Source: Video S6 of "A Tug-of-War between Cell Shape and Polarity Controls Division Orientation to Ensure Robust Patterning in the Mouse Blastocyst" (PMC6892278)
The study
The authors film mouse pre-implantation embryos live, measure cell shape, volume and division, and alter cell shape by isolating blastomeres or by squeezing cells or whole embryos in a confining device. They ask how cell shape and the apical domain influence the orientation of division, and how cells are allocated to inside and outside positions.

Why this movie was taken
A whole embryo was flattened between a coverslip with micropillars and the dish for about 15 h, starting at the compacted 8-cell stage; this movie follows it after release. H2B-GFP (green) marks chromatin in nuclei and mitotic cells; mT (red) marks plasma membranes. Live confocal imaging at 37°C. Top: XY plane; bottom: orthogonal YZ plane of the same embryo, with axes drawn. The printed clock (hh:mm, apparently counted from the start of compression) runs from 16:00 to 31:30, about 30 min per frame. Scale bar drawn; probably 20 µm, as in the related figure panels.

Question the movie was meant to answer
What happens to the overall shape of the embryo and to the arrangement of its cells after compression is released?

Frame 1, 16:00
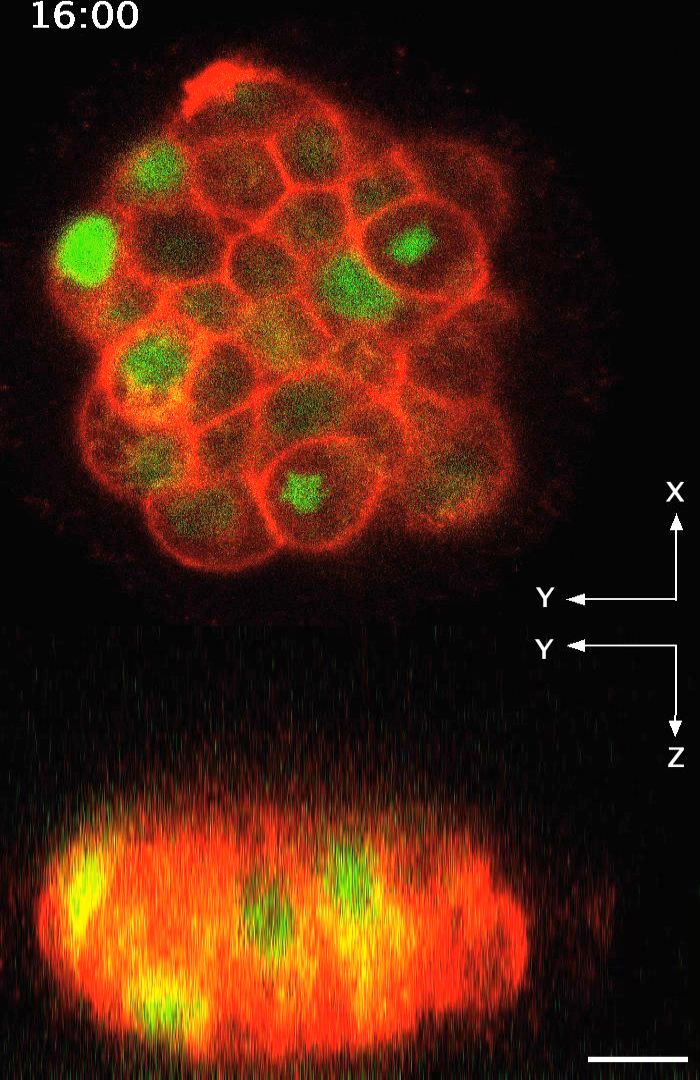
The early mouse embryo is a small cluster of blastomeres held together by E-cadherin adhesion and shaped by cortical actomyosin tension. From the 8-cell stage, blastomeres polarise with an apical domain facing outward. In later divisions, daughters that stay outside and polar generally become trophectoderm, and apolar daughters enclosed inside form the inner cell mass; outer cells then pump fluid to open the blastocoel. Left alone, tension and adhesion keep the cluster roughly spherical. This embryo spent about 15 h flattened, so its divisions took place in an abnormal geometry. Release tests whether that geometry is fixed in the cell arrangement or whether cells can exchange neighbours and round the embryo up.

About an hour after release, the embryo is still a pancake, roughly twice as wide as it is thick in YZ, and axial blur probably makes it look thicker than it is. The mT outlines show over twenty cells in one plane, closely packed with many small profiles enclosed by others, and no cavity is apparent. Peripheral cells bulge outward, giving a lobed margin. Cycling continues: two cells have rounded up with compact H2B-GFP chromatin, so they are in mitosis, while most others keep broad interphase nuclei.

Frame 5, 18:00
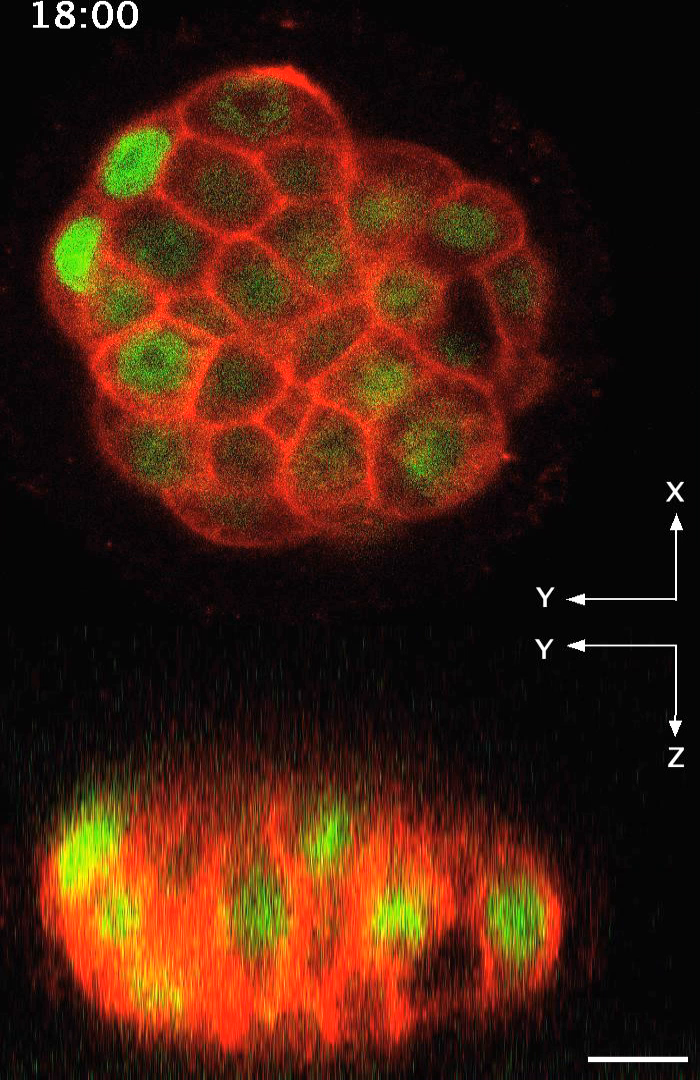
Three hours after release the embryo hasn't rounded up: it remains a flat disc in YZ, even slightly wider, so elastic recoil alone isn't restoring a sphere on this timescale. Its cells, however, keep cycling. The two mitotic cells leave mitosis within about half an hour, their compact H2B-GFP chromatin giving way to smoother, interphase-like nuclei. A more interior neighbour then condenses its chromatin at 17:30, and by 18:00 no mitotic figure remains there, so it has probably divided. These divisions and the accompanying shape changes alter local contacts, but 30 min sampling and possible drift in focus make individual neighbour exchanges hard to prove.

The new development is a dark, mT-poor space just inside the outer cells on one flank, first visible in YZ at 17:30 and larger by 18:00. It is probably fluid collecting as an early blastocoel, and the widening on that side fits. A large vacuole or pale cell remains possible, since faint H2B-GFP lies at one end.

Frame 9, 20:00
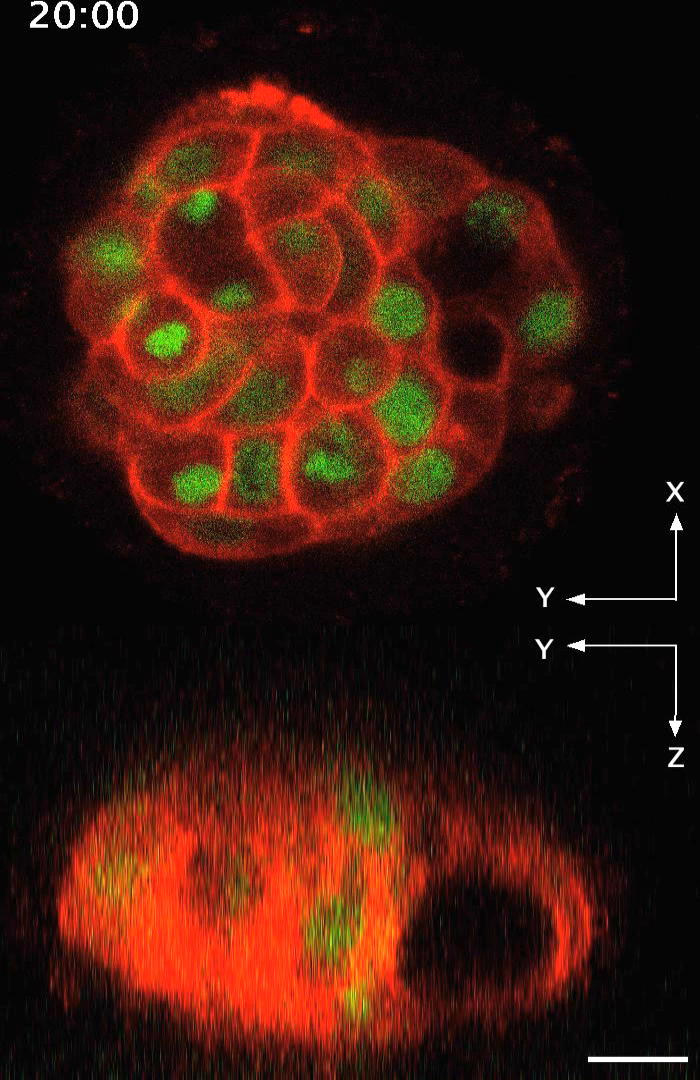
The embryo is now clearly cavitating while still flat. The mT-poor space on one flank grows in YZ and by 20:00 spans about a quarter of the embryo's width, with a thin outer rim and the other cells packed on the far side. This supports fluid accumulation over a pale cell. In other work, outer cells drive this with Na⁺/K⁺-ATPase pumping and tight junctions, so these cells are probably sealing and transporting despite their flattened history. XY shows two dark spaces separated by membrane. The first, rounder one is shrinking by 20:00 while the newer one grows, as expected if several early fluid pockets compete or merge (seen in other mouse embryos, PMC6912163), though vacuoles remain possible.

Division has also surged, inside and at the surface. Of two surface cells with intense H2B-GFP, one shows ragged, condensed chromatin at 18:30 and the other at 19:30, so both were cycling. An interior cell forms a metaphase plate at 19:30, and at 20:00 a nearby cell is in late anaphase while at least two others hold compact or plate-like chromatin. Rounding and cleavage remake contacts, yet the overall outline barely thickens: so far, neither division nor fluid has rounded the embryo.

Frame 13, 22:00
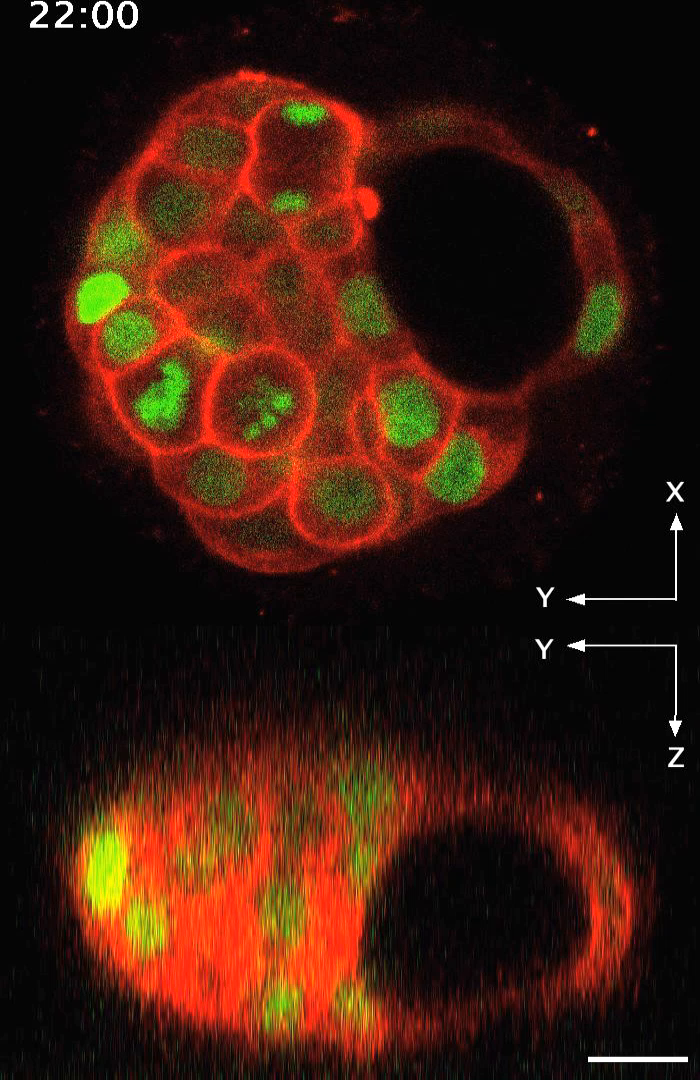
The embryo is now organising as an asymmetric blastocyst while still flattened. Fluid fills one large, smooth cavity that dominates one flank in XY, walled by thin outer cells. One wall nucleus lies flattened along the rim, as in mural trophectoderm; the remaining cells pack against the other side, where the inner cell mass probably forms. The smaller lumen shrinks through 21:00, abuts the main one with only a faint partition at 21:30 and is gone by 22:00, so it probably fused into it, although drainage is possible. The cavity now spans over a third of the YZ width.

Divisions continue. Next to the cavity, a metaphase plate at 21:30 probably became the late anaphase seen now, with one chromatin mass near the embryo surface and the other deeper. Two neighbours entered mitosis within the last half hour. In YZ the embryo gains cavity volume and some width but remains clearly flattened, so rounding still lags behind cavitation.

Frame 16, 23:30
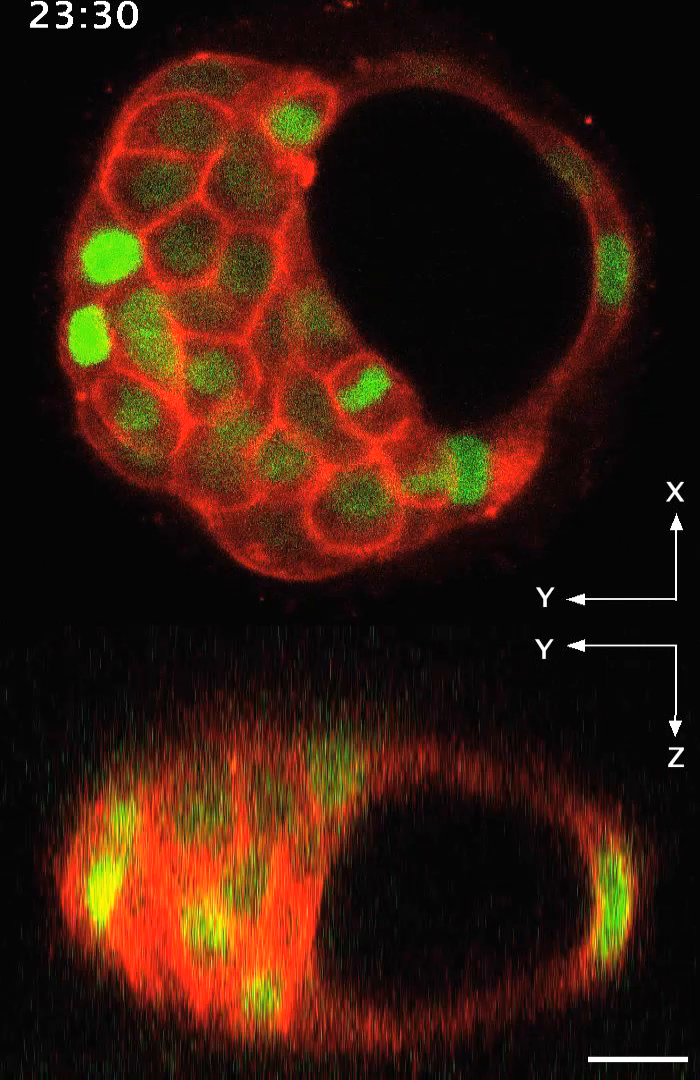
Fluid pressure is now reshaping the embryo from within. In YZ the blastocoel grows from just over a third to rather more than two-fifths of the width and deepens by about a quarter, nearly doubling its XY area, yet the outer profile barely thickens. The added volume is therefore accommodated largely by thinning the walls and by pushing the remaining cells into a crescent on the opposite side. The mural wall nucleus stays flattened, as expected in a stretching epithelium.

Division continues to sort cells between positions. The late-anaphase cell near the surface has completed division by 22:30. A second cell goes from metaphase at 22:30 to two cells with small nuclei at 23:00, one peripheral and one deeper, so this division probably supplied an inside cell, unless the deeper daughter reaches the surface above or below this plane. The other 22:00 mitotic cell is lost from view and its outcome is uncertain. A cavity-bordering cell rounds up, forms a plate at 23:00 and by 23:30 shows a shorter chromatin bar in a smaller cell, probably after anaphase.

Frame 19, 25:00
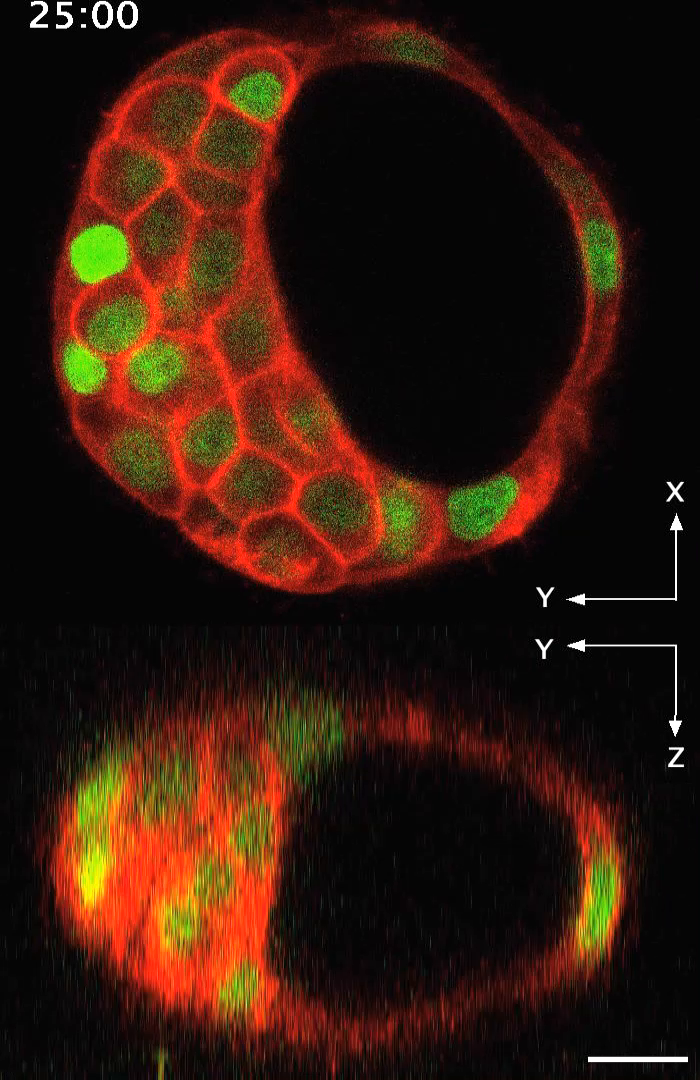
Blastocoel expansion is now beginning to drive the shape change. The cavity goes from rather over two-fifths to about half of the embryo's width in YZ and deepens by about a sixth. The full width hardly changes while thickness rises by roughly a tenth, the first clear step toward rounding. The embryo is still flattened, but in XY it rounds out and its lobed margin smooths, probably as pressure stretches the epithelium. Where the cell mass meets the wall, one nucleus turns to lie along the cavity surface and separates from its neighbour, as expected of cells spreading into mural trophectoderm.

The cell mass thins into a narrower crescent and its contacts shift. An initially more interior nucleus moves between two brightly labelled peripheral nuclei, which separate. This suggests intercalation, though movement in Z could contribute. The bright nuclei keep smooth outlines without condensation, so they are probably in interphase with unusually abundant H2B-GFP, like the bright surface cells that entered mitosis earlier. The cavity-bordering cell is in interphase by 24:00, confirming mitotic exit, then flattens; no new mitotic figure is clear in this plane.

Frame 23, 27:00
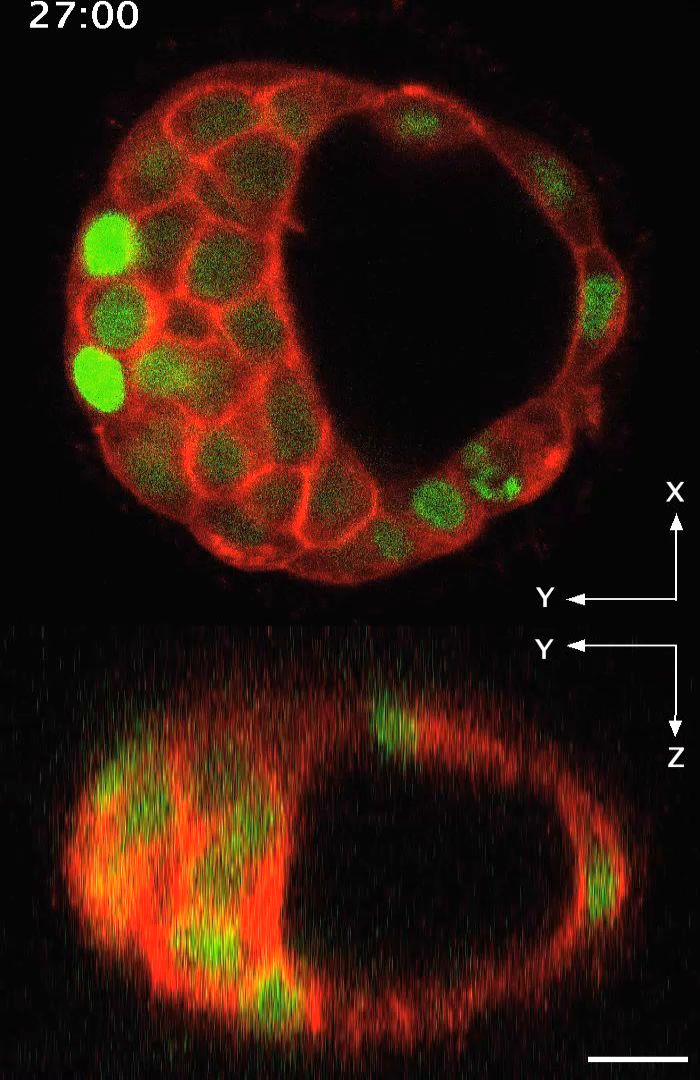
The blastocoel undergoes a partial collapse after further expansion. Until 26:30 it enlarges by about a fifth in XY area and the embryo thickens with it; by 27:00 it has lost about 40% of that area and a third in YZ, its outline is angular, and the mural cells are thicker, with nuclei bulging rather than stretched. The embryo also thins by nearly a tenth. Because both planes shrink together, focus drift alone is an unlikely explanation, and the paired rise and fall suggest that fluid pressure is what holds the flattened embryo up.

In other blastocysts, pressurised walls leak and recoil, often when trophectoderm cells divide and loosen their junctions. Here, a cell where the mass meets the wall is in mitosis at 25:30 and exits by 26:00, a mural cell with clumped chromatin bulges at 26:00, and a roof nucleus looks condensed in YZ at 26:30. That cause is plausible but unproven, since no leak is visible.

At 27:00 another mural nucleus is clumped, in either early mitosis or fragmentation. The inner crescent broadens as tension drops, while the intercalated cell keeps its place. The two bright peripheral nuclei stay smooth and unfragmented.

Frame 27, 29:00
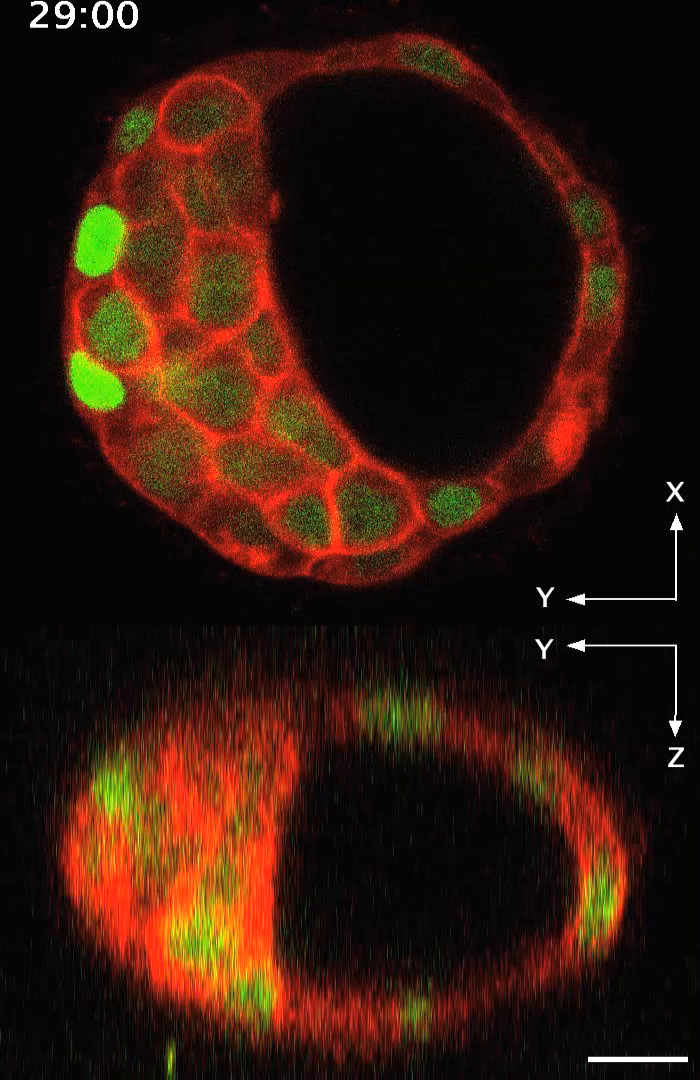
The blastocyst recovers from its partial collapse by pumping the blastocoel full again. The collapse bottoms out around 27:30, when the cavity's XY area is about half its 26:30 value and mural cells bulge as thick lobes. Refilling follows within an hour and a half: by 29:00 that area is about half as large again as at the minimum, the outline is smooth and most of the wall has thinned. So the epithelium probably resealed while ion and water transport continued, though no leak site is visible.

Renewed pressure narrows the inner crescent again, and the two bright peripheral nuclei lengthen or curve along the surface, as in stretching polar trophectoderm. The intercalated cell stays between them, so that arrangement survives a deflation cycle.

The clumped mural nucleus becomes bilobed, then a smooth oval by 28:00, arguing against fragmentation; it was either folded under low tension or leaving mitosis, with no second daughter clear. In YZ thickness begins to recover as the cavity refills, but the embryo remains about 1.5 to 1.6 times wider than thick.

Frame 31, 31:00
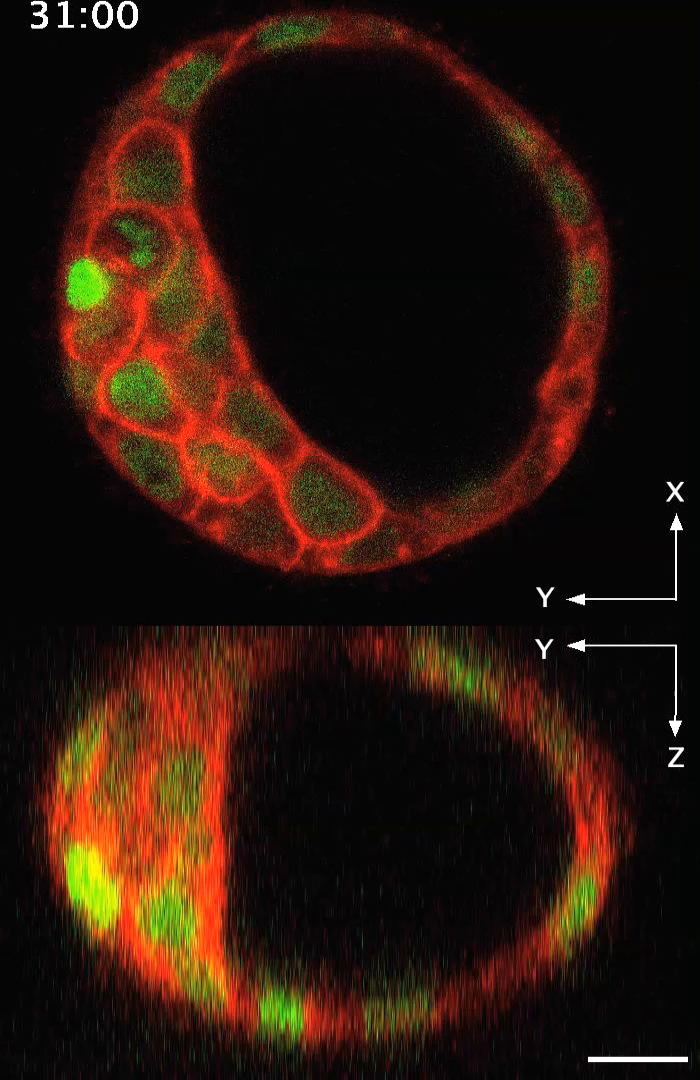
Blastocoel expansion is now visibly rounding the embryo. In YZ the distance between roof and floor rises steadily by about a fifth while the width hardly changes, so the width-to-thickness ratio falls from about 1.55 to 1.4 or less, because the top of the embryo now reaches the edge of the recorded stack. XY dimensions stay nearly constant, so tilting is an unlikely explanation. The cavity reaches nearly 60% of the YZ width and gains roughly a third in XY area. Continued fluid pumping probably pushes the compliant wall outward along the flattened axis, while the inner mass is pressed into a thinner crescent.

Cells in and over that crescent keep cycling and shifting. One bright peripheral nucleus breaks into ragged, condensed chromatin at 30:00, so it entered mitosis, roughly 11 hours after bright surface cells did so in the flat embryo. At 30:30 it is compact and about half its interphase area, which fits one daughter with its sister out of plane, but no anaphase was caught. The other bright nucleus leaves the plane. A deeper neighbour rounds up with clumped chromatin at 31:00, probably in early mitosis.

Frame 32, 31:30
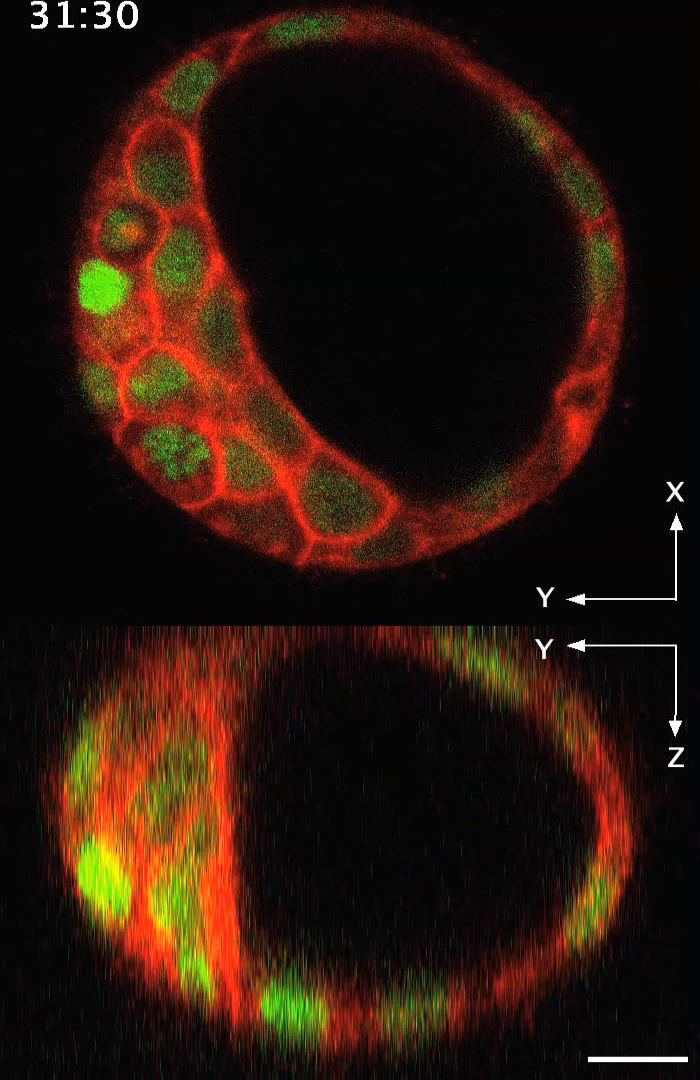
The blastocyst holds the shape it reached in the previous half hour. The blastocoel and outer wall keep nearly the same size in XY and YZ, and the embryo stays somewhat flattened, with its top still cut off by the stack. Fluid pressure and wall tension are probably close to balance for now, so rounding is substantial but incomplete.

The cell mass keeps dividing and shifting under this steady shape. The deeper cell with clumped chromatin is replaced by a smaller round profile with a small nucleus, probably one daughter just after division, with its sister out of plane. Its inner neighbours shift into the freed space. A surface cell that was flattened along the rim rounds up with patchy, condensing H2B-GFP, as in prophase.

The bright peripheral nucleus is smooth, compact and slightly larger than half an hour earlier, as a daughter nucleus re-expanding after mitosis would be. A shift in focus could also enlarge it, and mitotic arrest or death can't be excluded without seeing its sister.

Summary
Adhesion and cortical tension hold the early embryo together, while division and, later, fluid pumping remodel it. At 16:00 this embryo was a solid, lobed disc roughly 1.8 times wider than thick, with cells in mitosis. It didn't spring back, and many cells divided between 18:30 and 23:30 without rounding it. A space opened on one flank at 17:30, and by 22:00 a single blastocoel dominated that side. The outer cells thinned into a mural trophectoderm-like wall, while the rest were pressed into an opposite crescent, probably inner cell mass under polar trophectoderm. By 25:00 the cavity took about half of the YZ width, and the embryo had thickened by roughly a quarter since 16:00, though blurred edges limit precision. Thickness kept rising to 26:30, then fell by nearly a tenth as the blastocoel lost about half its XY area by 27:30. It rose again with refilling, bringing the ratio from about 1.55 at 29:00 to 1.4 or less by 31:00, and this shape held at 31:30.

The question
After release, the flattened embryo slowly becomes rounder and forms a blastocyst, but isn't fully spherical by 31:30. The YZ views at 16:00, 25:00, 29:00 and 31:30 show this clearly, although the last is cut off by the stack. XY becomes nearly circular. The cells are not locked into their compressed arrangement: the packed disc at 16:00 becomes a thin wall and a crescent by 25:00, and one deeper cell apparently intercalates at the surface. The movie therefore answers overall shape well but arrangement partly. Thickness rises, falls and rises again with the cavity, which supports fluid pressure as the driver of rounding. Without lineage tracking, an uncompressed control or a block of pumping, it can't prove that cause, nor show final fates or inside cell numbers.

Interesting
1. Two dark spaces appear on one flank by 20:00; the older one shrinks as the newer grows, and only one remains by 22:00. In other mouse embryos several fluid pockets coalesce into one cavity (PMC6912163), and geometry might bias their site here. Fairly sure of two spaces, unsure of mechanism. Test: fast 3D imaging with a fluid tracer, varying the compression axis.

2. The blastocoel partly collapses between 26:30 and 27:30, then refills, and the embryo ends thicker than before. Pressure cycles might help the wall remodel. Mitotic or clumped chromatin in wall cells just beforehand could explain a leak. Sure of the collapse, unsure of its cause or role. Test: puncture the cavity or inhibit Na⁺/K⁺-ATPase with ouabain, then measure rounding alongside uncompressed controls.

3. Surface cells with saturated H2B-GFP enter mitosis at 18:30 and 19:30, and a bright nucleus in the same region does so again at 30:00. They are probably high expressors cycling about every 11 hours, and the small nucleus after 30:30 is probably a daughter. Sure of the condensed chromatin, unsure of lineage and ploidy. Test: track them in 3D, then measure DNA content and stain for phospho-histone H3, cleaved caspase-3 and CDX2.

